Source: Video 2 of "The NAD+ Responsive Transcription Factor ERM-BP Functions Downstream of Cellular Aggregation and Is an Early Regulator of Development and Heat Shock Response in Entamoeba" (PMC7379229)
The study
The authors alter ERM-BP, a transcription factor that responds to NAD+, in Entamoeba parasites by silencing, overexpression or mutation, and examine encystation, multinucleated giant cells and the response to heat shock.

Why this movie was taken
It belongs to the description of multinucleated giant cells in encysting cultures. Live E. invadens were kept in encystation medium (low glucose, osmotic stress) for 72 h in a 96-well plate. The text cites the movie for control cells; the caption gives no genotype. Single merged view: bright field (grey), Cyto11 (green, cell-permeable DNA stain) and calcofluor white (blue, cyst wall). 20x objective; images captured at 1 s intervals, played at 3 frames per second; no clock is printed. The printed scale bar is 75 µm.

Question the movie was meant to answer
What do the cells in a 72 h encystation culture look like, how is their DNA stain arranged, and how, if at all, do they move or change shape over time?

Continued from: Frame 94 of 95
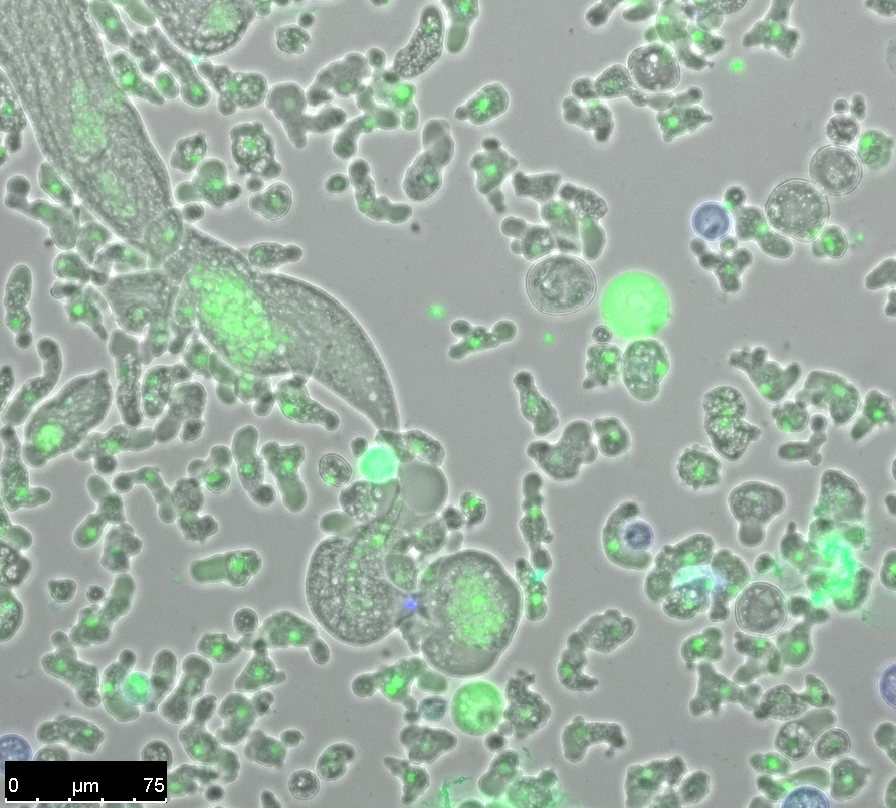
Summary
After 72 h in encystation medium the culture was still mixed: crawling amoebae, unstained round cells, a few immobile calcofluor-walled cysts and at least one giant cell. Over about 93 s the giant streamed its cytoplasm from a bend and a broad rear into one leading arm, probably under actomyosin-generated pressure. Its tip advanced well over 200 µm before leaving the field at about 77 s, at about 5 µm/s early on and 2.5-4 µm/s later. By 18 s its main Cyto11 mass had resolved into packed lumps, probably nuclei. Small cargo overtook this mass at 5-16 µm/s; the mass itself slowed from 6-7 µm/s, was almost still from about 27 to 46 s, then crept on at 1-2 µm/s. A string of Cyto11 spots left the rear from about 18 s, passed the bend and the neck by about 31 s, and joined a looser group that was stretched through the turn from 66 s. The front turned between about 40 and 46 s. The limb to the rear thinned from about 10 µm at 34 s to about 2 µm by 70 s and apparently broke at 78-83 s, as a small amoeba crossed it. The rear kept Cyto11 spots of its own. A smaller granular cell reversed direction between about 71 and 93 s. No fusion was visible.

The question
Largely answered for shape and movement. Most cells are lobed amoebae with one or a few compact Cyto11 spots, and they extend, bend and crawl; calcofluor-walled cysts are few and stay put (frames 1-94). The giant holds a packed, lumpy Cyto11 mass plus smaller patches, and the neighbouring lobe and a smaller granular cell have their own masses (clearest in frames 19, 47, 72 and 94). The giant moves by uneven streaming, carrying these masses forward (frames 1-35, 72-94), and seems to divide by tearing off its rear (frames 60-94). Individual nuclei are not securely resolved, so they cannot be counted, and walled cysts show too little Cyto11 to judge nuclear number. The movie does not show how the giant formed, and without a stated genotype or comparison it says nothing about ERM-BP.

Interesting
1. The giant probably divides by pulling itself apart with help from a neighbour. Its neck thins as the front crawls away, a small amoeba crosses the neck, and the limb is then left with a blunt end and the rear's strap with a rounded stump (frames 66-94). Tearing fission of confined E. invadens giants, with uneven sharing of nuclei and trophozoites severing the bridge, has been reported (PMC6079502), and E. histolytica also completes division by severing a thin bridge mechanically (PMC2659751). Confidence is high for thinning and the crossing, moderate for severing, low for the amoeba as its cause. A membrane dye, and photobleaching of a cytoplasmic reporter across the strap, would test it.

2. Probable nuclei travel as two kinds of cargo: a packed cluster that deforms without scattering, and a loose group, partly drawn from the rear, that shears apart (frames 19-94). Binding or crowding may hold the cluster. Confidence is high for the motion, low for the cause. Nuclear-envelope and cytoskeletal markers, with actin or microtubule drugs, would help.

3. Clear bulges on the rear and neighbouring lobe come up within 1-3 s and do not draw in Cyto11 patches; those on the rear later shrink or fill with granules (frames 43-60, 70-86). They may be blebs that fail to become fronts, though some could belong to overlapping cells. Confidence is moderate. Membrane and F-actin reporters, plus myosin inhibition, would test this.

4. At one frame per second the tip runs at 2.5-5 µm/s, several times the 0.66 µm/s reported for whole giant cells moving under confinement (PMC6079502). A pseudopod front can outrun its cell body, but the difference also makes the frame interval worth confirming. Confidence is high for the difference if the stated interval is right.

